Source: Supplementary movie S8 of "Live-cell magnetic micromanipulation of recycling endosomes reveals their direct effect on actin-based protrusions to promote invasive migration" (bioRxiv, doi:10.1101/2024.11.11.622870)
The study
The authors inject GFP-coated magnetic nanoparticles (GFP-MNPs) into living human A2780 ovarian cancer cells. The particles bind Rab25, a recycling-endosome protein tagged with an anti-GFP nanobody and mCherry, so a magnetic tip can pull on Rab25. They test how Rab25 position relates to F-actin and cell shape.

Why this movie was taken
It tests the role of the formin FMNL1, an actin-polymerising protein. Cells have one FMNL1 allele disrupted and received anti-FMNL1 siRNA; a separate movie shows control siRNA. Rab25 is doxycycline-induced from its own locus. Cells are in 3D cell-derived matrix. Spinning-disk confocal, about 79 min; printed clock in min:s; panel clocks can differ slightly. Top row: GFP-MNPs over brightfield, GFP-MNPs (green), NBGFP-mCherry-Rab25 (orange). Bottom row: F-actin (Lifeact-iRFP670) over brightfield, three-channel merge (F-actin blue), F-actin in an intensity colour scale. The magnetic tip is a shadow at left in brightfield; '+Magnet' labels its presence. Red arrowheads are the authors' marks. Scale bar length not given here.

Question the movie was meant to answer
In an FMNL1-depleted cell in 3D matrix, what happens to the particles, Rab25, F-actin and cell outline when the magnet is applied?

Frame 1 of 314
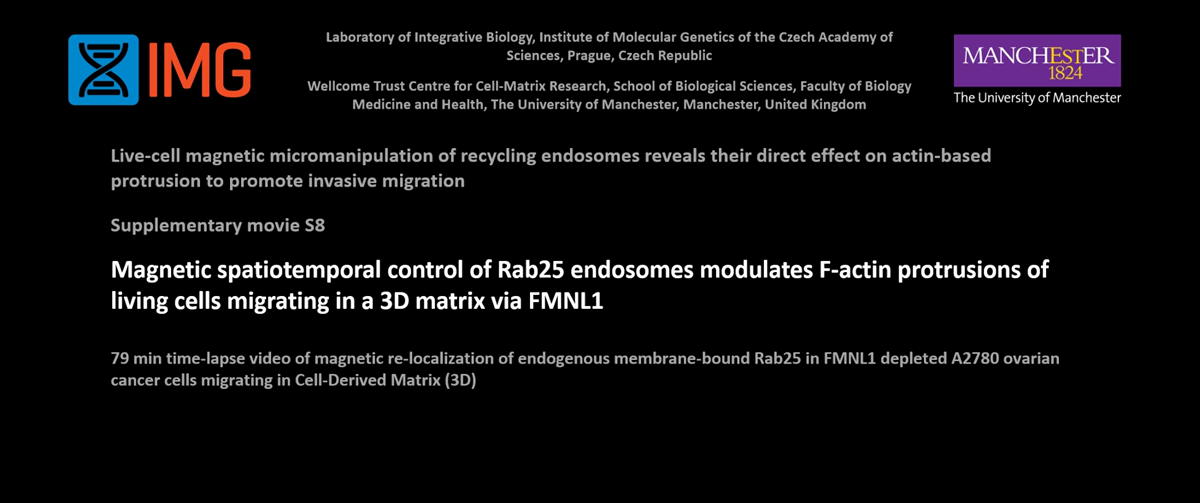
The system is an A2780 ovarian cancer cell moving through cell-derived matrix, where invasion depends on delivering membrane and cargo to the front and building actin protrusions there. Rab25 is a small GTPase that marks recycling endosomes; in earlier work on these cells it associates with α5β1 integrin and promotes its recycling near pseudopod tips, supporting invasion in 3D matrix. FMNL1 is a formin, which nucleates and elongates unbranched actin filaments, so it could link Rab25 endosomes to local F-actin assembly.

Here the anti-GFP nanobody on mCherry-Rab25 captures injected GFP-MNPs, giving the magnet a handle on endosomes carrying Rab25. If Rab25 position instructs protrusion through FMNL1, depleted cells should still let particles and Rab25 move toward the tip, but F-actin and the cell edge should respond weakly. If Rab25 itself failed to move, a missing protrusion would say little about FMNL1. Because one allele is disrupted and the rest is silenced by siRNA, some FMNL1 may remain, and other formins or Arp2/3 could still build actin.

No cell is visible yet: this frame is a title card, whose wording "via FMNL1" is the authors' conclusion, so the starting state of Rab25, F-actin and cell shape remains unknown.

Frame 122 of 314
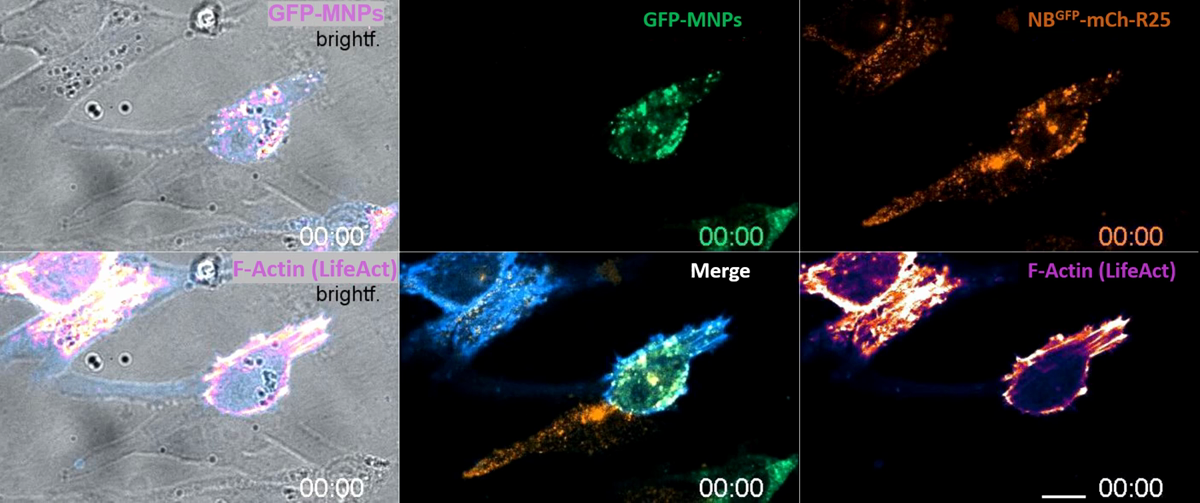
Before the pull, the injected cell already has a polarised actin skeleton: Lifeact marks a dense, spiky cortex and parallel bundles running into a short protrusion on the side away from where the tip will come. FMNL1 depletion therefore has not abolished F-actin assembly; other formins, Arp2/3 or residual FMNL1 probably sustain it. This gives the test a useful baseline, since a later failure to protrude toward the magnet would not reflect a general lack of actin.

GFP-MNPs sit in many puncta through the cell body, with a few in the protrusion, and Rab25 has a similar punctate pattern, consistent with nanobody capture on endosomes. No '+Magnet' label is present, and neither signal is gathered on the tip-facing side.

The elongated Rab25-positive cell touching it lacks particles and visible Lifeact, so its Rab25 must not be mistaken for pulled endosomes. A thin, Lifeact-poor process also runs toward the tip side; its owner is unclear.

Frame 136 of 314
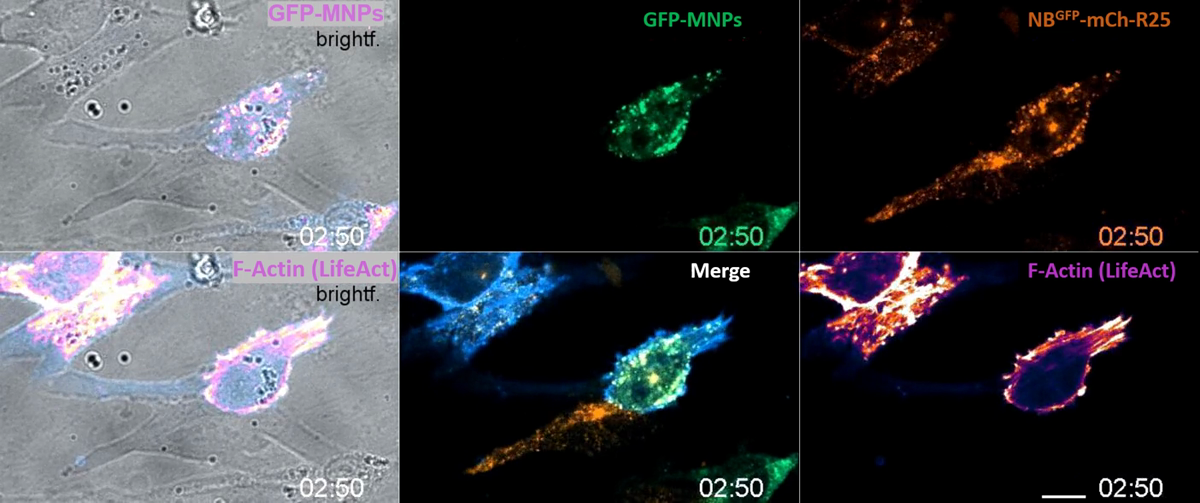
The injected cell holds its polarity over this unpulled baseline: nearly three minutes pass without '+Magnet', and its Lifeact-rich cortex and the bundles in its protrusion keep the same layout, still facing away from the future tip side. The small cortical spikes change in detail, but the cell body neither advances nor collapses, so actin here is probably turning over within a stable architecture despite FMNL1 depletion.

GFP-MNP and Rab25 puncta shift locally within the cell body, yet neither signal gains a bias toward the tip side. This is consistent with ordinary endosome traffic and clustering, though puncta moving through the confocal plane could look the same. The particles therefore cause no directed redistribution on their own, which sets the background against which a magnetic pull must stand out.

The process on the tip side stays Lifeact-poor, but its thin far end appears to creep outward by roughly 5–10% of its length. It is faint, so a slow focus change may contribute. If real, this cell can extend toward the tip side without any pull, so a small lengthening there later could not be credited to the magnet.

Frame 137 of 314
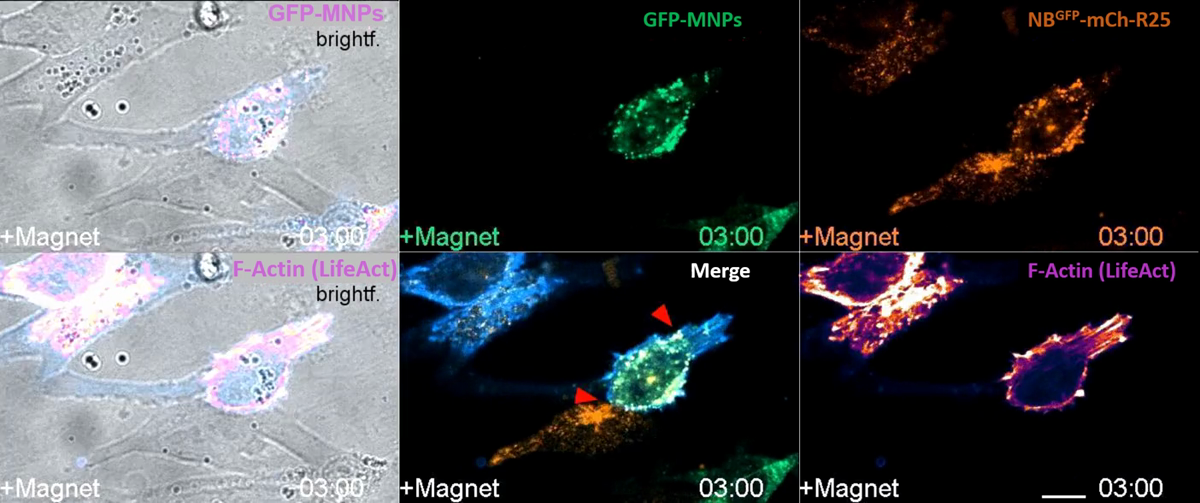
The pull is announced but can barely have begun, and the injected cell has not visibly responded. '+Magnet' is on, yet no dense tip shadow is near the cell; a faint soft blur below the process was already there at the start of the recording, so it is not evidence of the tip. GFP-MNPs and Rab25 remain scattered around the cell body, with many puncta still on the side away from the tip. A single dim particle punctum sits at the mouth of the process, about where one lay before the label appeared.

Puncta now outline the cell periphery more clearly, but Rab25 in the particle-free neighbour and the faint Lifeact in the process brighten at the same moment. That neighbour has no magnetic handle, so a small focus or acquisition shift probably explains these changes.

F-actin keeps its cortex and away-facing bundles, and the outline is unchanged, including at the arrowheads. The Lifeact-poor process looks continuous with the injected cell in brightfield, so it is probably its own, giving the cell an existing but actin-poor extension toward the magnet.

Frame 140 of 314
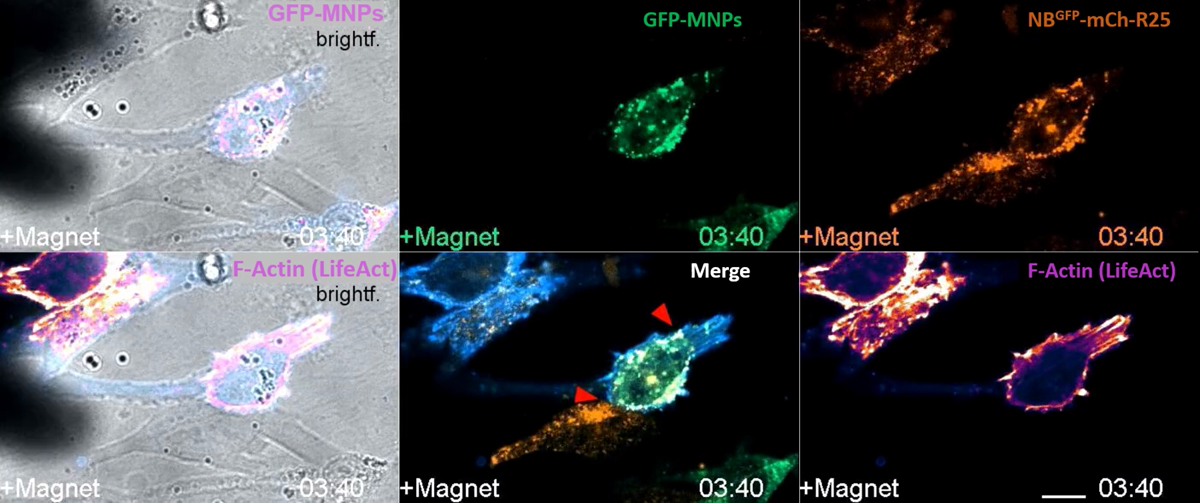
The injected cell is only now coming under strong pull: the tip's dense shadow reaches the far end of the cell's long process during this interval. Magnetic force falls steeply with distance, so the endosomes probably felt little until the last 20 seconds or so.

GFP-MNPs and Rab25 still overlap around the cell periphery, with many puncta on the side away from the tip. Only a dim punctum or two of GFP-MNPs lie at the mouth of the process, and none travel along it. Endosomes are probably still held by motors, cytoskeletal tethers and crowding around the nucleus. Rab25 also shifts in the particle-free neighbour, so small rearrangements here cannot be credited to the magnet.

The Lifeact cortex, away-facing bundles and cell outline are unchanged, and the process stays actin-poor. This does not yet test FMNL1, because Rab25 has not been relocated. The stronger Lifeact overlay in the cell nearest the tip comes from the darkened brightfield, not new actin.

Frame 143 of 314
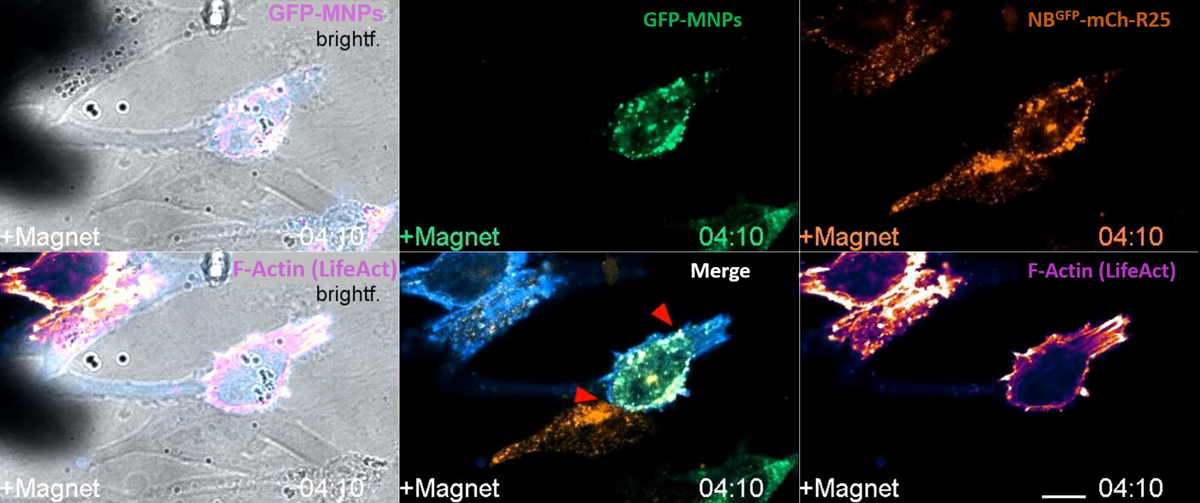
The endosomes are resisting the pull: the tip has been in place for about 30 seconds, yet the injected cell shows no net movement of GFP-MNPs or Rab25 toward it. The larger double-positive clusters keep their places relative to one another, including the central spot and the group along the flank facing away from the tip, and none evidently enters the process. Freely suspended endosomes under enough force should drift together, so these are probably caged by the cytoskeleton and nucleus or held by motors, and any movement may be slow creep as those attachments turn over. The force on each cluster may also still be small at this distance. Rab25 in the particle-free neighbour flickers by a similar amount, which is ordinary traffic.

The cell outline holds, and Lifeact remains in the cortex and away-facing bundles, with only slight intensity changes there. With Rab25 still in place, this quiet says nothing yet about FMNL1.

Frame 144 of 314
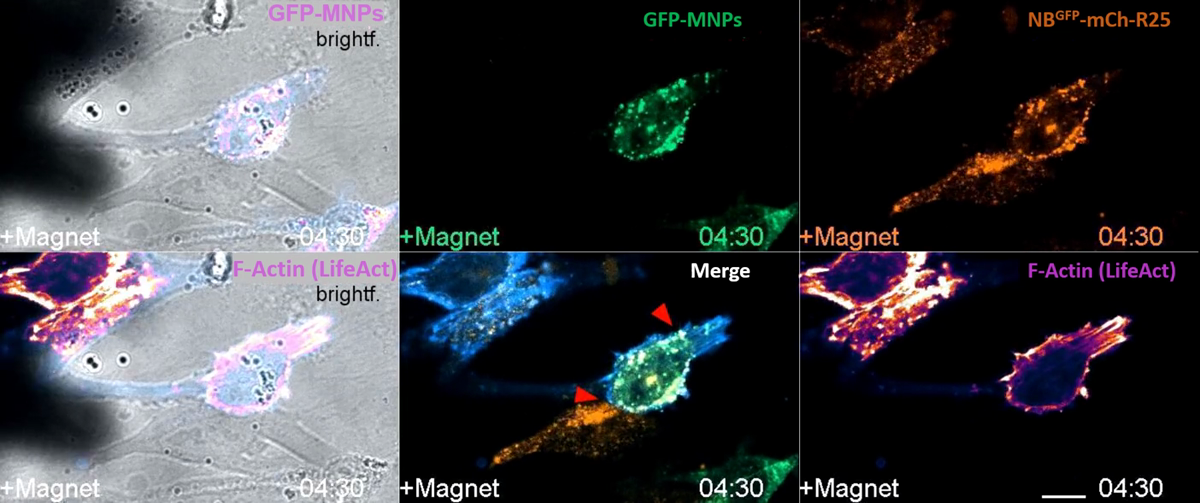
The injected cell still shows no directed response, although the pull on its endosomes has probably just increased. The tip's shadow has deepened and now covers more of the far end of the cell's process, so the tip was still being positioned when I described it as already in place, and the earlier lack of movement says less about tethering than I suggested.

Over these 20 seconds, the main GFP-MNP and Rab25 clusters keep their arrangement around the nucleus and along the flank facing away from the tip. Small differences in puncta brightness are no larger than the flicker of Rab25 in the particle-free neighbour. Neither signal has visibly entered the process, which keeps its shape, so the cell is not being dragged or made to retract.

Lifeact stays in the cortex and the away-facing bundles. With Rab25 not yet relocated, FMNL1's role remains untested.

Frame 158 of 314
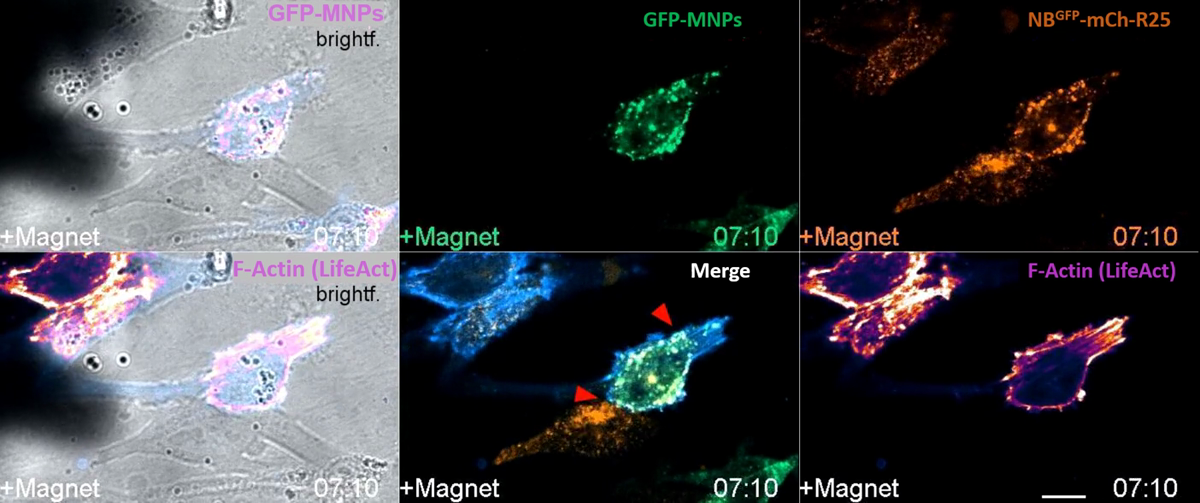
The injected cell's endosomes still resist capture: after almost three more minutes, with the tip now shading more of its process, GFP-MNPs and Rab25 have not accumulated on the side facing it. Puncta rearrange within the body, but the central cluster and the far-flank clusters persist, and double-positive puncta still reach into the away-facing protrusion. Tethers, crowding or insufficient force could each explain this.

F-actin keeps the same polarity. Lifeact bundles remain strongest in the away-facing protrusion, while the process toward the tip stays actin-poor and the outline between the arrowheads holds.

The clearest change is in the actin-rich cell nearest the tip, whose near end gradually rounds into a lobe edged by Lifeact. This cell has Rab25 but no visible GFP-MNPs, so magnetic pulling on Rab25 is unlikely to be the cause; spontaneous blebbing or mechanical disturbance by the tip is more plausible. With Rab25 not clearly relocated in the injected cell, FMNL1's role remains untested.

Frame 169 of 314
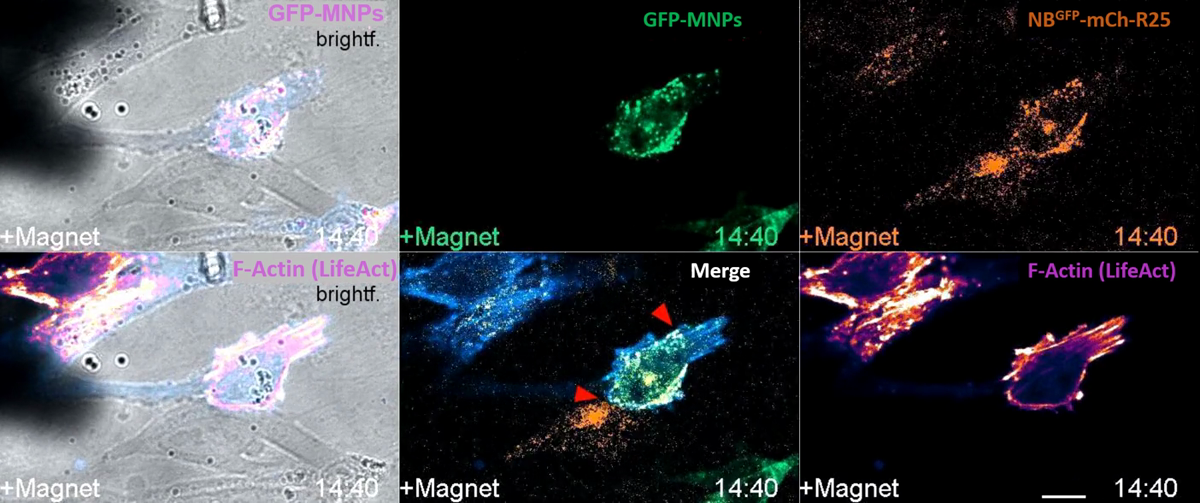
The injected cell's endosomes still do not accumulate toward the magnet after another seven and a half minutes, during which the tip's shadow recedes a little. By 14:40 GFP-MNPs and Rab25 still form the crescent along the cell edge facing away from the tip that was there earlier, and the central cluster persists. Only very faint particle puncta sit at the mouth of the process, no more than before. Rab25 detection drops against rising noise in every cell, so the apparent gathering of Rab25 into one spot in the particle-free neighbour may mostly be loss of its dim, dispersed endosomes.

F-actin does remodel. Lifeact rises by roughly 40% along the upper flank, where a mesh with short projections builds up in the half of the body nearer the tip, and a short spike of cortex sharpens where the body meets the process. No outgrowth follows, and bundles still fill the away-facing protrusion. With particles and Rab25 unmoved, this looks like ordinary cortical turnover rather than an answer to Rab25 position. In the cell nearest the tip, which has no visible particles, the rounded lobe gives way to bundled actin, so that deformation was transient.

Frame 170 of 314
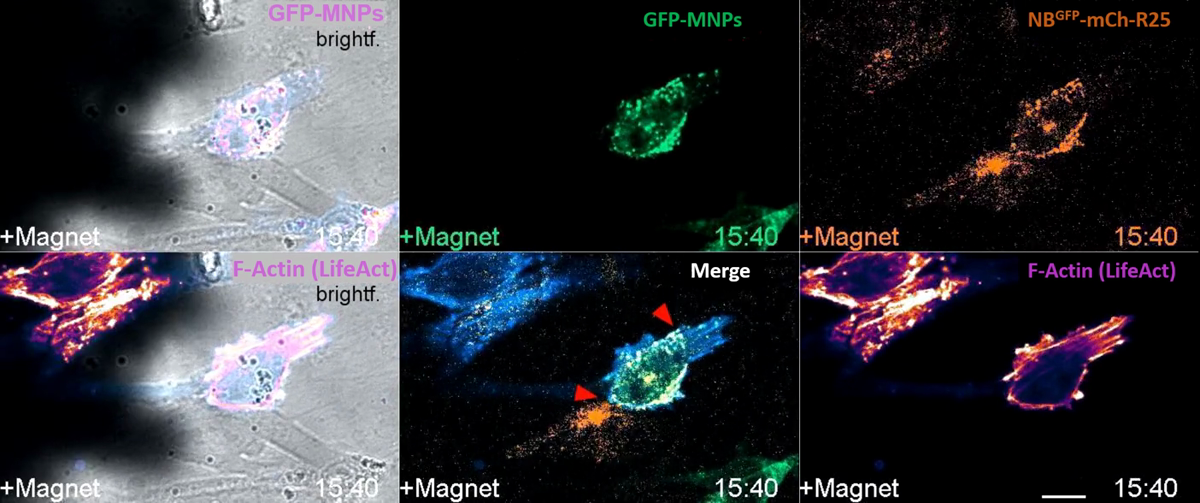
The pull on the injected cell's endosomes has probably just risen sharply: within this minute the tip was brought closer, and its shadow now covers most of the cell's process and nearly reaches the body. The earlier pull therefore acted from farther away, so insufficient force becomes a stronger explanation for the endosomes staying put so far.

The cell has not yet answered. GFP-MNP and Rab25 clusters keep their central spot and their crescent along the far flank, and neither signal leans toward the tip. The few dim particle puncta at the mouth of the process have not advanced.

Lifeact still marks the cortex, the projections on the upper flank and the away-facing bundles, with only small local brightening at the flanks, and the outline holds. The tip's approach has thus not visibly dragged or collapsed the cell, leaving a fairly clean starting point for this stronger test.

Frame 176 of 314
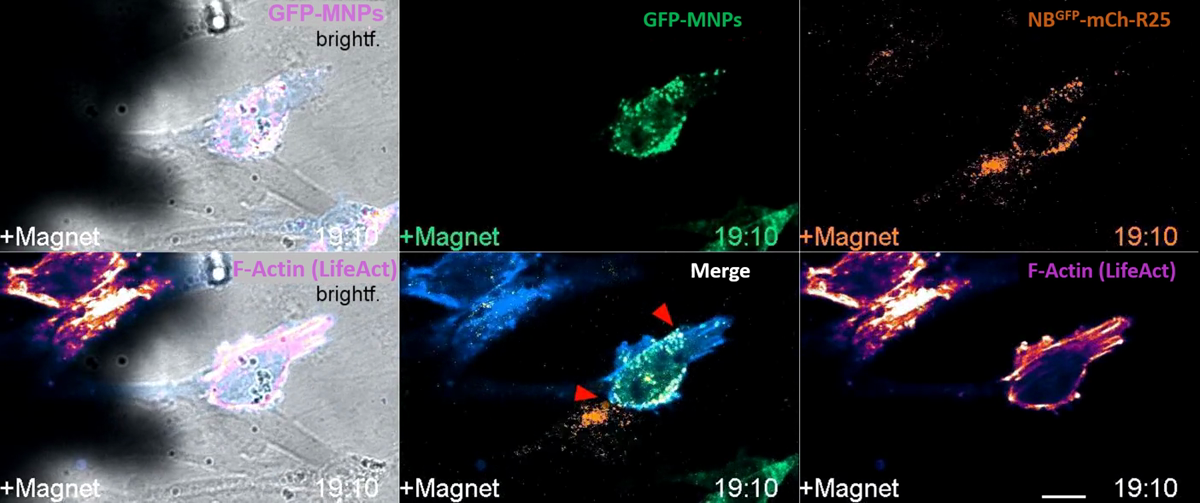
The injected cell does not yield as a whole to the closer magnet, but a first trace of particle entry appears. Over three and a half minutes a few very dim GFP-MNP puncta become clearer just inside the base of the process, where signal roughly doubles while whole-cell GFP stays level. Slow creep of a few particles under stronger pull could explain this; so could ordinary traffic or a small focus change. The bulk of GFP-MNPs and Rab25 remains along the far flank and into the away-facing protrusion.

The central Rab25 spot weakens, but dim signal and background fall together in every cell between 17:10 and 18:10. This is probably a detection or display change, not endosome loss, since the GFP-MNPs do not thin with it.

Actin remains active despite FMNL1 depletion. Projections on the upper flank become stalked, round-ended knobs by about 18:10, without growing into a sustained protrusion, while the away-facing bundles keep the cell's polarity. Weak force alone now explains the mostly stationary endosomes less easily; tethering or crowding probably contributes. Rab25 is still not relocated, so FMNL1's role downstream remains untested.

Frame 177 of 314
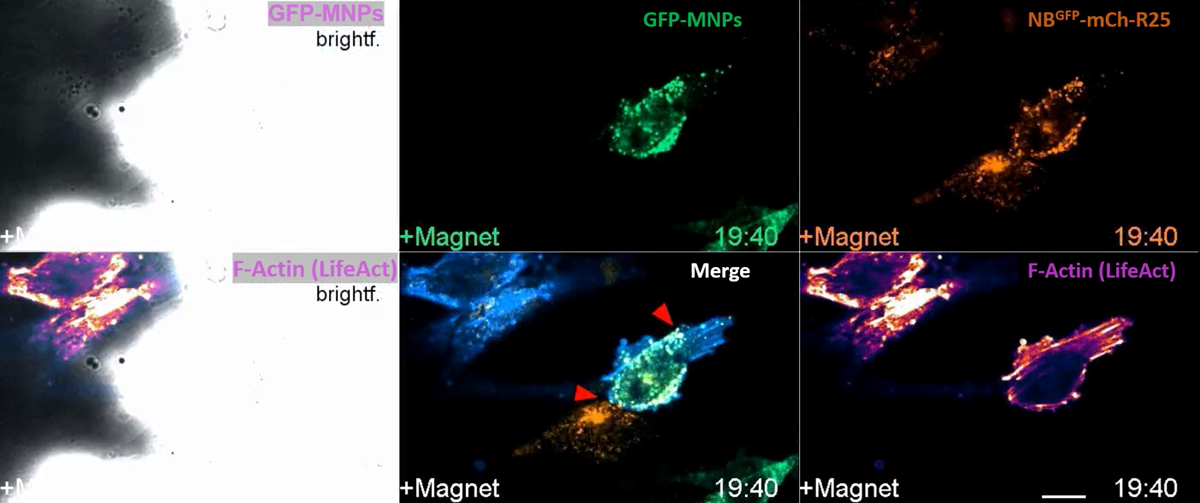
The injected cell shows no new response in these 30 seconds; what changes is how much of its Rab25 can be detected. Rab25 signal rises at once in the injected cell, its particle-free neighbour and the cell nearest the tip, while brightfield saturates. This points to altered acquisition rather than new Rab25 recruitment, and supports my reading that the earlier thinning was not endosome loss.

The recovered signal shows that the neighbour still has many dispersed Rab25 puncta around a compact centre, probably a perinuclear recycling compartment.

In the injected cell, Rab25 again matches GFP-MNPs along the far flank, in the cell centre and into the away-facing protrusion, so the particles probably remain coupled to endosomes there. The stationary pattern is thus not explained by wholesale particle release. The dim particles at the base of the process are an exception: no Rab25 is detectable with them even now. They may be unbound, or carry too little Rab25 to see. Lifeact keeps the knobbed upper flank and away-facing bundles, and outlines an unchanged cell body now that brightfield cannot.

